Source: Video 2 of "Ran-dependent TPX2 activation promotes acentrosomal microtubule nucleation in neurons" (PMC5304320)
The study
The authors use dissociated mouse hippocampal and cortical neurons in culture to ask what the microtubule-associated protein TPX2, and the Ran-importin signalling that can regulate it, do for microtubules and neuron shape.

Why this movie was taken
It is the knockdown half of a pair; a separate movie shows a neuron with non-targeting control shRNA. Mouse cortical neurons (from E18 pups) were cotransfected before plating with EB3-mCherry and a Tpx2-targeting shRNA (label "shTpx2"), then cultured for 4 days. EB3 binds growing microtubule plus ends, so EB3-mCherry (single channel, grey) shows growing ends as moving, comet-like spots. Single panel, live imaging on an inverted microscope with a TIRF illuminator, 60x objective, 561 nm laser. Images were acquired every 500 ms over 2 min; the file has 114 frames and the printed clock runs from 0:00:00 to 0:01:53, so about 1 s per frame here. Scale bar 10 µm.

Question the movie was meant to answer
How do EB3 comets behave (how often they appear, how fast and how long they move) in different parts of the neurites of a neuron expressing Tpx2 shRNA?

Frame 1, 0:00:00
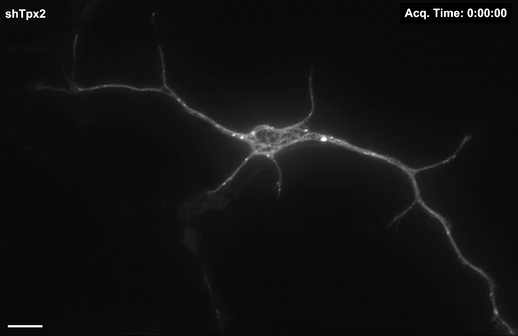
This cortical neuron, four days in culture, keeps its shape with microtubules running along every neurite. Their plus ends alternate between growth and shrinkage, and EB3 binds the newly added tubulin just behind a growing tip, so EB3-mCherry marks ends that are polymerising at that moment. In other work, mature axons have almost uniformly plus-end-out microtubules, whereas young minor neurites already contain both orientations, with most growing ends pointing outward (PMC12718633). TPX2, best known for promoting Ran-dependent microtubule nucleation in mitosis, may also seed or stabilise microtubules in neurites. The shRNA should lower TPX2, so the movie tests whether comets appear less often, or run differently, near the soma, along shafts and at tips.

The neuron is already polarised in outline and branched: two long processes leave opposite ends of the soma, each with side branches, alongside several short neurites. Whatever TPX2 remains, this cell could still build long arbors. Which process is the axon is uncertain without a marker. EB3 forms a mesh in the soma and a continuous signal along the shafts, probably soluble protein plus some binding along the microtubule lattice, as overexpression often causes. Small puncta in the shafts and near some tips are candidate comets; the large, very bright body at the base of one process is more likely an aggregate. Only movement can separate them.

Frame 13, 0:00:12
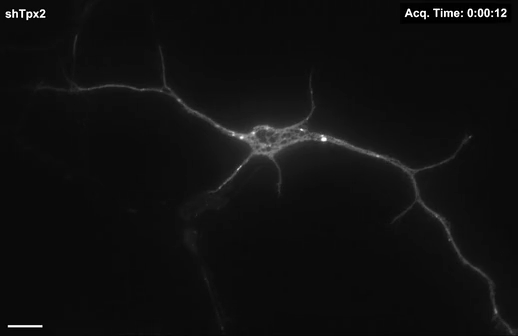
Microtubule plus ends grow steadily in this neuron despite the Tpx2 shRNA, mostly outward, while its arbor holds its shape. In the thick process beyond the bright body, an EB3 comet runs continuously away from the soma from 0 s, passing mid-shaft at 8–12 s at about 0.14 µm/s; another follows about 2 µm behind it and fades by 11 s. In the straight short neurite, the one that bends near its end, a comet moves nearly 2 µm toward the bend at a similar pace, and a second bright punctum appears midway along the shaft at 8 s. In the curved short neurite beside it, a comet advances about 1 µm into the tip by 10 s and then fades.

The upper neurite carries comets both ways, one outward and one moving about 1.4 µm toward the soma, so its microtubules have mixed polarity. Small puncta on the soma side of the very large body also travel, while the body stays fixed, which strengthens the aggregate reading. Several puncta at the other pole of the soma barely move, so not every bright spot is a growing end. Continued growth is unsurprising: TPX2 may be only partly depleted, and other factors can also nucleate microtubules. Whether comets are fewer needs the control.

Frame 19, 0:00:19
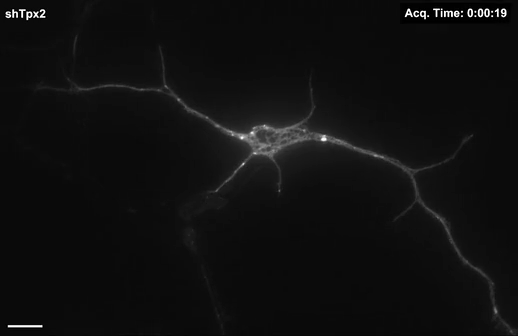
Several microtubule plus ends continue sustained growth, and new ones start beside them. In the straight short neurite, the leading comet reaches the bend by 19 s after about 3 µm of travel since 0 s. From the midway punctum, two comets now separate, one running about 1.5 µm toward the soma and one about 2 µm outward. Two microtubules of opposite polarity have either crossed there or started from a common site. Another comet appears ahead of them at 17 s.

In the curved short neurite, EB3 gathers into a compact punctum just short of the tip at 17 s and is still there at 19 s, with no visible lengthening: a plus end has probably entered the tip, where it can help support the neurite without pushing it forward. A punctum at the soma edge near this neurite's base fades at about the same time, but it was too far away to be the same comet. A spot on the soma near the base of the thick process moves about 1 µm toward that process by 17 s and then stops, consistent with a short growth run that stalls. The mid-shaft comet of the thick process keeps growing outward, a further 1 µm or so by 19 s.

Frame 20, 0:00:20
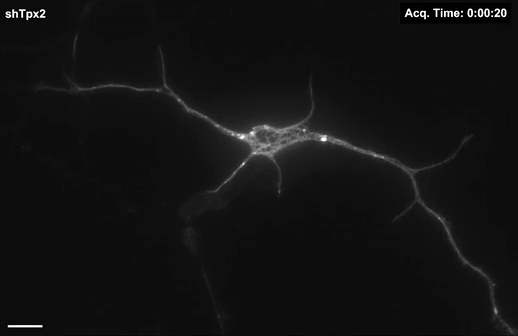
Over this second the neuron's arbor is unchanged, and no growing end can be seen to advance, as expected when comets here cover only 0.1–0.2 µm in a second. The spot on the soma near the base of the thick process looks brighter but keeps the place where it stopped at about 17 s. Puncta at the process base at the opposite pole also look brighter and more crowded, with their brightest member in place. The whole image refreshes at this step and fine background structure changes with it, so these gains may be better-preserved detail rather than EB3 loading.

The punctum near the tip of the curved short neurite holds its position with no lengthening, so that microtubule may have stalled there. In the straight short neurite, the brightest spot is the comet that has been running toward the soma; it now sits still about 4 µm from the cell body and has probably paused. The outward comets in that neurite keep their spacing.

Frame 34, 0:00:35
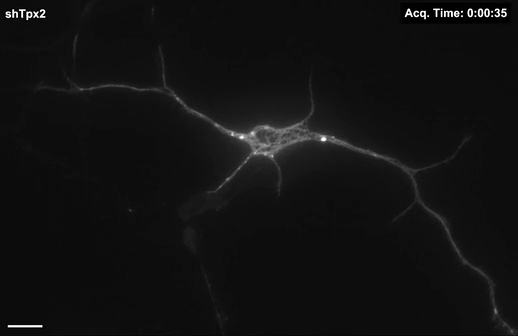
Microtubules grow along most neurites during these 15 s, chiefly outward, while the arbor keeps its length and branching. In the straight short neurite, the string of puncta is a series of separate outward comets: two in the outer half advance 2–3 µm each, and two more start in the proximal half at about 24 s and creep outward at about 0.1 µm/s. In the curved short neurite, the punctum near the tip dims within about 5 s of first appearing, leaving only a faint signal that edges on about 1 µm without lengthening the neurite, so that end probably slowed and lost most of its EB3 cap. A second comet runs 1 µm along its shaft from 25 s, and a new one appears at its base by 31 s and moves outward.

In the thick process, the mid-shaft comet travels on another 2 µm as it dims, an inward comet appears behind it at about 25 s, and one beyond the branch points completes a run of over 4 µm by 33 s. On the opposite process, a comet enters the first side branch and is about 3 µm along it by 35 s. The somatic spot near the thick process disappears by 25 s, and a punctum just beyond the bright body, present from 27 s, barely advances.

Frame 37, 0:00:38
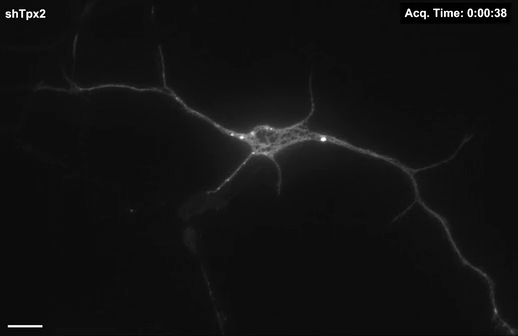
Microtubule growth continues through these three seconds, while the arbor keeps its shape. In the straight short neurite, the comet nearest the tip moves outward by about half a micrometre, a steady part of a run that has lasted since 17 s. The brighter punctum behind it seems fixed because an outward comet has just slowed there, about 10 µm along the shaft. At this neurite's base, EB3 brightens at 36–37 s, where a punctum has been gliding along the lower edge of the soma toward the neurite since about 28 s, and then weakens.

At the base of the curved short neurite, the punctum has advanced almost 1 µm since 31 s and becomes faint at 37–38 s, so its plus end had begun to grow into the shaft before its EB3 signal dropped. Fine detail is poorest at 38 s, so this is not proof that growth ended. The punctum just beyond the bright body disappears by 37 s. Two new puncta appear at the soma's upper edge at 38 s, probably ends starting growth or entering focus.

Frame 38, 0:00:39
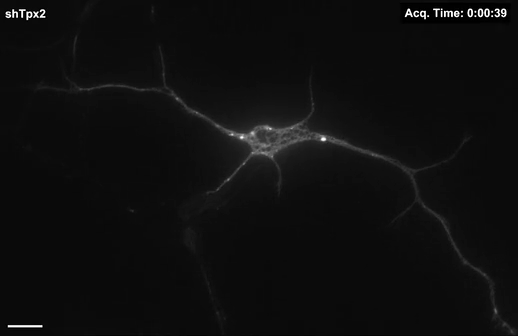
Microtubule growth continues with no change in the arbor over this second, which is too short for any comet here to move clearly. In the straight short neurite, the EB3 spot nearest the tip lies near the bend, on the course of the outward run that began at 17 s; its mean pace, about 0.15 µm/s, predicts only a tiny step, so the apparent jump of half a micrometre is not a real burst of speed. The brighter punctum behind it stays in place. Nearer the soma, a second comet that has been creeping outward since 24 s is clearer again, while the brightness at the neurite's base fades.

At the base of the curved short neurite, the small punctum is visible again just inside the shaft, on the path it was following before it dimmed. The simplest reading is one continuing growth run whose signal was briefly lost, rather than a fixed site that flickers. The spots at the soma's upper edge persist, and faint new puncta near the upper neurite's base and along the opposite process remain candidates only, because the image refreshes in this step.

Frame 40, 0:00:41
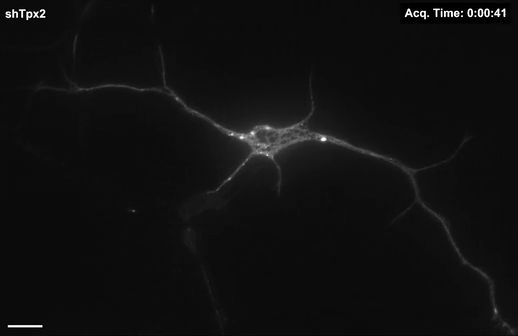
Microtubule growth continues in both directions, while the arbor stays the same. In the straight short neurite, the brighter mid-neurite spot now moves toward the soma, by perhaps half a micrometre since 38 s. An outward comet arrived at this place just before, so the two have probably crossed, and this one marks a microtubule whose plus end points inward, as seen earlier nearer the soma in the same neurite. The comet near the bend goes on outward. In the thick process, the mid-shaft spot moves slightly toward the soma as it fades, continuing the inward run that began at about 25 s.

On the soma's upper edge, one of the new spots shifts about 1 µm along the edge and joins the bright site there. At 41 s, small spots also stand out within the lower soma mesh and along its lower edge by the bases of the two short neurites. Microtubules starting or resuming growth could do this, but fine detail sharpens across the picture in that same step, so these puncta may be newly resolved rather than newly formed.

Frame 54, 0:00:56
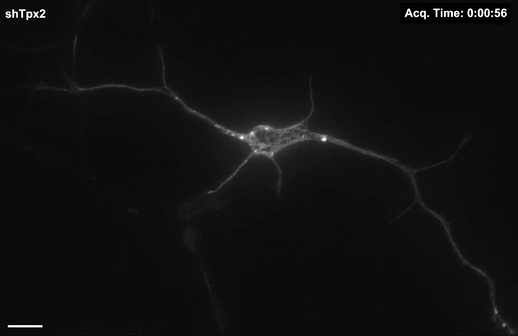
Microtubules make some of their clearest runs in these 15 s, and they point both ways. In the straight short neurite, the outward comet that started at 17 s passes the bend and reaches the tip by 56 s, a run of about 6 µm in 39 s, or 0.15 µm/s; the tip does not clearly extend. The mid-neurite comet moves about 1.5 µm toward the soma by 51 s before fading, so this neurite contains microtubules of mixed polarity. A faint outward comet follows from about 42 s. In the curved short neurite, one comet moves outward through the base until 49 s and another advances about 1.5 µm further along the shaft.

In the upper neurite, two outward comets travel on until about 45 and 53 s, and in the first side branch of the opposite process a comet continues outward to nearly 6 µm. In the soma, a punctum on the lower edge starts toward the straight neurite's base at about 47 s. The spot on the soma's upper edge persists in place. A punctum near the far end of the thick process brightens and then holds still, so it does not show distal growth by itself.

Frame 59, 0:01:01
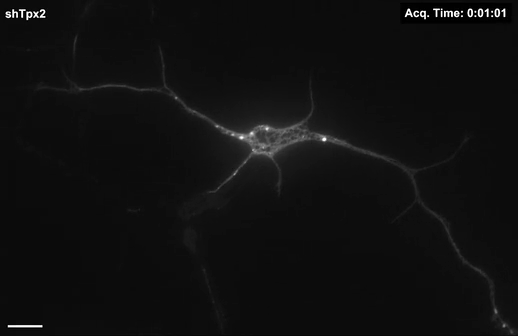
In the straight short neurite, the long outward run ends: the EB3 spot at the tip dims over these five seconds without the tip advancing, so that microtubule has probably stopped growing. A punctum appears mid-shaft at 57 s and stays almost in place to 61 s, stretching slightly at the end. It lies where the inward comet lost at about 51 s would have arrived, so that end may have recovered its EB3 and stalled, or another has started there. Closer to the soma, a weaker comet moves outward from about 56 s, and a faint one continues toward the bend.

On the soma's lower edge, one punctum keeps gliding toward the base of the straight neurite at about 0.1 µm/s, a growing end approaching that neurite from inside the cell body, while others nearby are brightest at 57 s and then thin out. In the opposite process, a comet begins moving toward the soma beside the bright fixed spots. The puncta at the far end of the thick process hold position, which fits stable EB3 accumulations better than distal growth. The arbor is unchanged.

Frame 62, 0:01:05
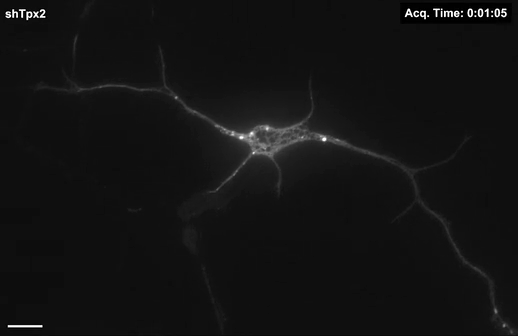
A growing microtubule end reaches the base of the straight short neurite from the soma: the punctum that has been gliding along the soma's lower edge since about 47 s arrives as a compact bright spot at the neurite's base by 64–65 s. The mid-shaft EB3 spot shifts a few tenths of a micrometre outward and then weakens after 64 s, consistent with a slow or stalling end. Two other comets in this neurite go on outward, one in the proximal third and a faint one near the bend, so the spots at its base, shaft and bend are separate plus ends.

At the opposite pole, EB3 in the process base resolves into several puncta by 64–65 s, and one of them continues toward the soma, now about 1 µm closer than at 61 s or earlier. A punctum also appears in the outer half of the upper neurite at about 65 s, a candidate new growing end. Fine detail sharpens generally at 64–65 s, so the weakest of these may be newly resolved rather than newly formed. The arbor does not change.

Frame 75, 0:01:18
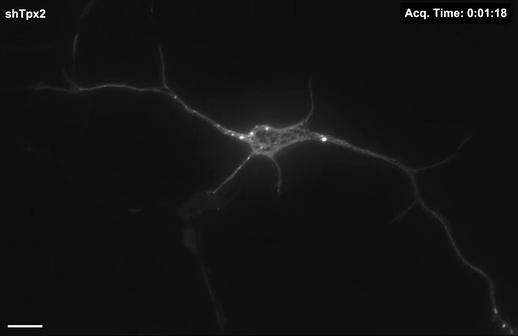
Microtubules extend steadily in several neurites while the arbor keeps its shape. The plus end that reached the straight short neurite from the soma now grows into it, moving about 2 µm outward by 78 s. Further along, another outward comet continues in the proximal half, and a faint one passes the bend and ends near the tip at about 78 s.

In the upper neurite, the EB3 punctum that appeared at about 65 s advances slowly outward, less than 1 µm by 78 s. A separate comet runs toward the soma, about 1.5 µm between 65 and 77 s at 0.12 µm/s, and is lost on reaching the neurite's base, so this neurite again shows both polarities. On the soma's upper edge, a small spot moves about 1 µm toward the upper neurite between 65 and 75 s. In the opposite process, a comet travels inward toward the bright fixed spot, which explains why that accumulation briefly stretches into a streak at 72 s. Further out along that process, a weak comet advances outward from about 71 s. In the curved short neurite, EB3 brightens near the tip from 72 s with little advance.

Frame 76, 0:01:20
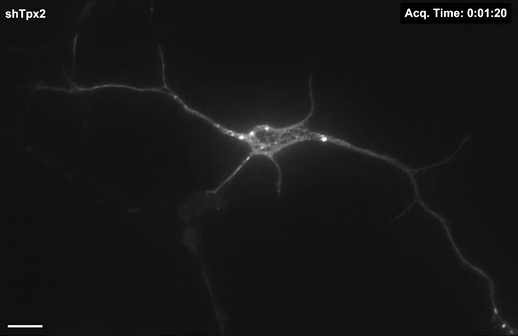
Microtubule growth continues on existing tracks over these two seconds, and the arbor does not change. Near the base of the straight short neurite, the bright EB3 spot is the plus end that entered from the soma; it has now grown about 2 µm into the shaft, and in this brief step it brightens with little movement and gains a weaker neighbour on its outer side. The punctum further along spreads into a faint streak, on the path of an older outward comet.

In the opposite process, the outermost bright punctum near the soma broadens outward by about half a micrometre. The bright core stays where it has been since the start, so a growing end may be leaving or passing that site, but the image refreshes in the same step and the change is too brief to call a run. The other bright accumulations there and on the soma's upper edge stay put, as does the brightest spot near the branch point. Small puncta in the lower soma stand out slightly more, without travelling.

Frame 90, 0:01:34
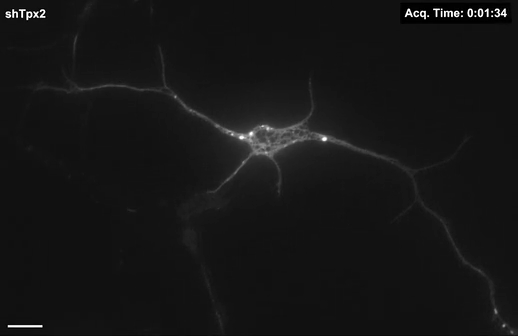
Microtubule growth persists in and around the soma over these 14 s, while the arbor stays unchanged. In the straight short neurite, the comet that entered from the soma is brightest at about 82 s and moves a further 1.5 µm or so outward by 94 s, about 4 µm from the base. Its pace, close to 0.12 µm/s, hardly varies, so this is one sustained run and not a set of paused ends. The tip of the neurite does not advance.

Within the soma, a comet travels along the lower edge away from the thick process from about 84 s, and another runs the opposite way from about 78 s, so growing ends in the cell body have no single direction. In the upper neurite, the slow outward comet reaches about 12 µm by 91 s and fades. In the side branch of the opposite process, a comet advances another 1–2 µm. The puncta around the fixed bright spot at that process's base thin out.

The main spot on the soma's upper edge weakens modestly from 87 s but does not disappear, so it is a long-lived EB3 accumulation whose load varies.

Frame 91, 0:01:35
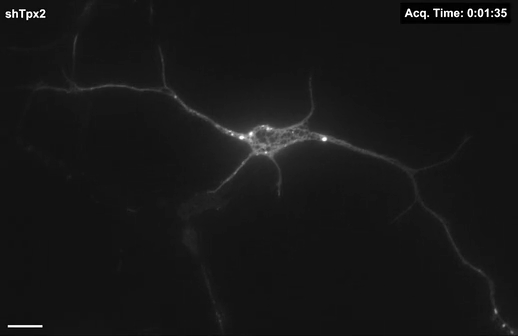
Microtubule growth shows no visible change over this second, which is shorter than comets here need to move clearly, and the arbor is unchanged. On the soma's lower edge between the two short neurites, a faint punctum brightens in place with a weaker one beside it, and a small spot stands out in the mesh toward the thick process. New or resumed growth could load EB3 at these ends, but the whole soma mesh sharpens in the same step, so the weaker spots may only be better resolved.

In the straight short neurite, the comet that entered from the soma looks dimmer, although it lies on the same outward course, so a single step gives no reason to think it has stopped. The comet gliding along the lower edge of the soma away from the thick process also holds its course. The bright accumulations flanking the soma keep their positions, so they still do not behave like growing ends.

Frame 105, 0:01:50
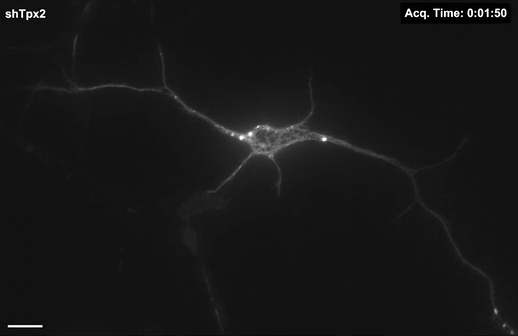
Microtubules keep growing along several routes while the arbor stays the same. In the straight short neurite, the comet from the soma advances nearly 2 µm more; it is the bright punctum at 108 s, almost 6 µm along the shaft by 110 s, and moves only a few tenths of a micrometre in the last two seconds because its pace is about 0.12 µm/s. In the soma, a comet glides about 2 µm along the lower edge, away from the thick process. On the upper edge, a punctum runs about 1 µm between 103 and 110 s, some 3 µm from the main spot, which persists until about 105 s and then dims; the two are separate.

In the upper neurite, a punctum near the bend and another just below it creep outward by half a micrometre or so between 95 and 106 s, slow growth close to a pause. A small group appears at the base of the curved short neurite from 104 s and remains at 110 s, suggesting new or resumed growth, though no end has clearly entered the shaft. In the first side branch of the opposite process, a comet is still growing outward.

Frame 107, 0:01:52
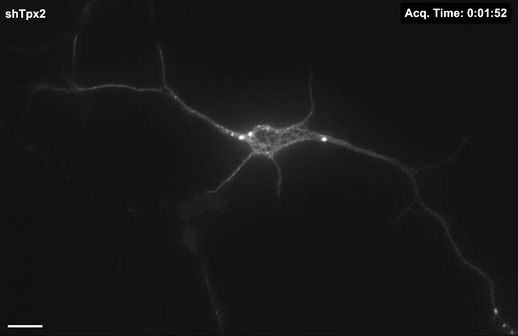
Microtubule ends around the soma change little in these two seconds, and the arbor stays the same. The puncta at the base of the curved short neurite are still present at 111 s but weaken by 112 s, with no spot entering the shaft, so any growth that resumed there was probably brief. At 111 s a compact punctum appears on the adjacent lower edge of the soma and holds its place at 112 s. It lies about 1.5 µm from that group, too far for one comet to cover in a second, so it is more likely another plus end starting or an EB3 site refilling.

In the straight short neurite, the comet that came from the soma dims about 6 µm along the shaft. After more than 40 s of steady outward growth in this neurite, two seconds of dimming could mean a pause or only lost detail. The bright spot on the soma's upper edge also dims in place. The bright accumulations flanking the soma remain fixed, while in the first side branch of the opposite process the comet is still near the outer part of the branch.

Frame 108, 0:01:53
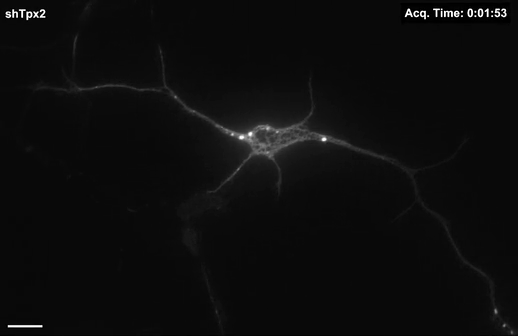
Microtubule growth is still under way at this point, and the arbor is the same. In the straight short neurite, the compact punctum about 6 µm along the shaft is the plus end that entered from the soma at about 65 s. It has grown outward at about 0.12 µm/s ever since, and was only faint one second earlier; the diffuse brightness about 2 µm beyond it belongs to an older outward comet. Its track can be traced back along the soma's lower edge to about 47 s, so one microtubule may have grown for more than a minute, though a handover between two ends at the neurite's base is possible.

Along the soma's upper edge, two spots brighten in place as a third fades. The punctum on the lower edge stays put and dims, but the image refreshes and darkens in this step, so these changes are uncertain.

Over nearly two minutes, sustained comets persist in the short neurites, the upper neurite and parts of both long processes despite the Tpx2 shRNA. They are mostly outward, with some running toward the soma. Whether they are fewer because of TPX2 loss needs counts from many cells.

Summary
This cortical neuron supports its arbor with microtubules whose plus ends grow in sustained runs, marked by EB3-mCherry, while EB3 also fills the soma mesh and shafts. The arbor keeps its architecture throughout. In the straight short neurite, comets follow one another: one runs from 0 to 19 s up to the bend, another covers about 6 µm from 17 s to the tip at 56 s, and a third enters from the soma at about 65 s and is 6 µm along by 113 s. Others move toward the soma there (9–21 and 37–51 s), in the upper neurite (0–14 and 60–77 s), in the thick process (25–53 s) and at the base of the opposite process (57–82 s). The neuron therefore contains microtubules of both polarities. Puncta also glide along the soma's edges. The large body beside the thick process and bright spots at the opposite pole stay fixed and are probably aggregates or stable EB3 accumulations.

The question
The movie answers this for one cell. Comets persist despite the shRNA. Most tracks run at about 0.1–0.2 µm/s, slower than the 0.2–0.4 µm/s reported for EB1 comets in cultured hippocampal neurons (PMC2717962), and commonly last 10–40 s. Hand-picked comets in the control cell run at mostly 0.1–0.2 µm/s, so no clear speed change is seen. Outward runs dominate. Comets are frequent in the straight short neurite but sparse along both long processes, whereas the control cell has dense tracks along several long processes. This suggests fewer growth events, but one cell per condition, fading and compression prevent a reliable count. Earlier work, as summarised in PMC11192530, found fewer EB3 events at the base and tip, but not the middle, of TPX2-depleted neurites. This cell cannot test that regional pattern.

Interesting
First, a punctum starts along the soma's lower edge at about 47 s, reaches the straight neurite's base at about 65 s and grows on to 113 s. If it is one microtubule, growth started in the soma can supply a neurite for over a minute; continuity at the base is likely, not certain. Imaging at the full frame rate, with a second tubulin label, would test it.

Second, shaft signal falls about fourfold in the thick process and still more in one side branch, but only by about a third in the opposite process and straight short neurite, while fixed spots in the thick process stay bright. Uniform bleaching alone does not predict this. Uneven illumination or local loss of EB3 could; confidence in the fading is high, in its cause low. A cytosolic marker would help. It also hides late comets in that process.

Third, apparent shortening of the upper neurite's end is under 1 µm and occurs early; the side-branch ends shift by about 1.5 µm or less while dimming strongly. Retraction is not supported. A membrane marker with longer imaging would decide.

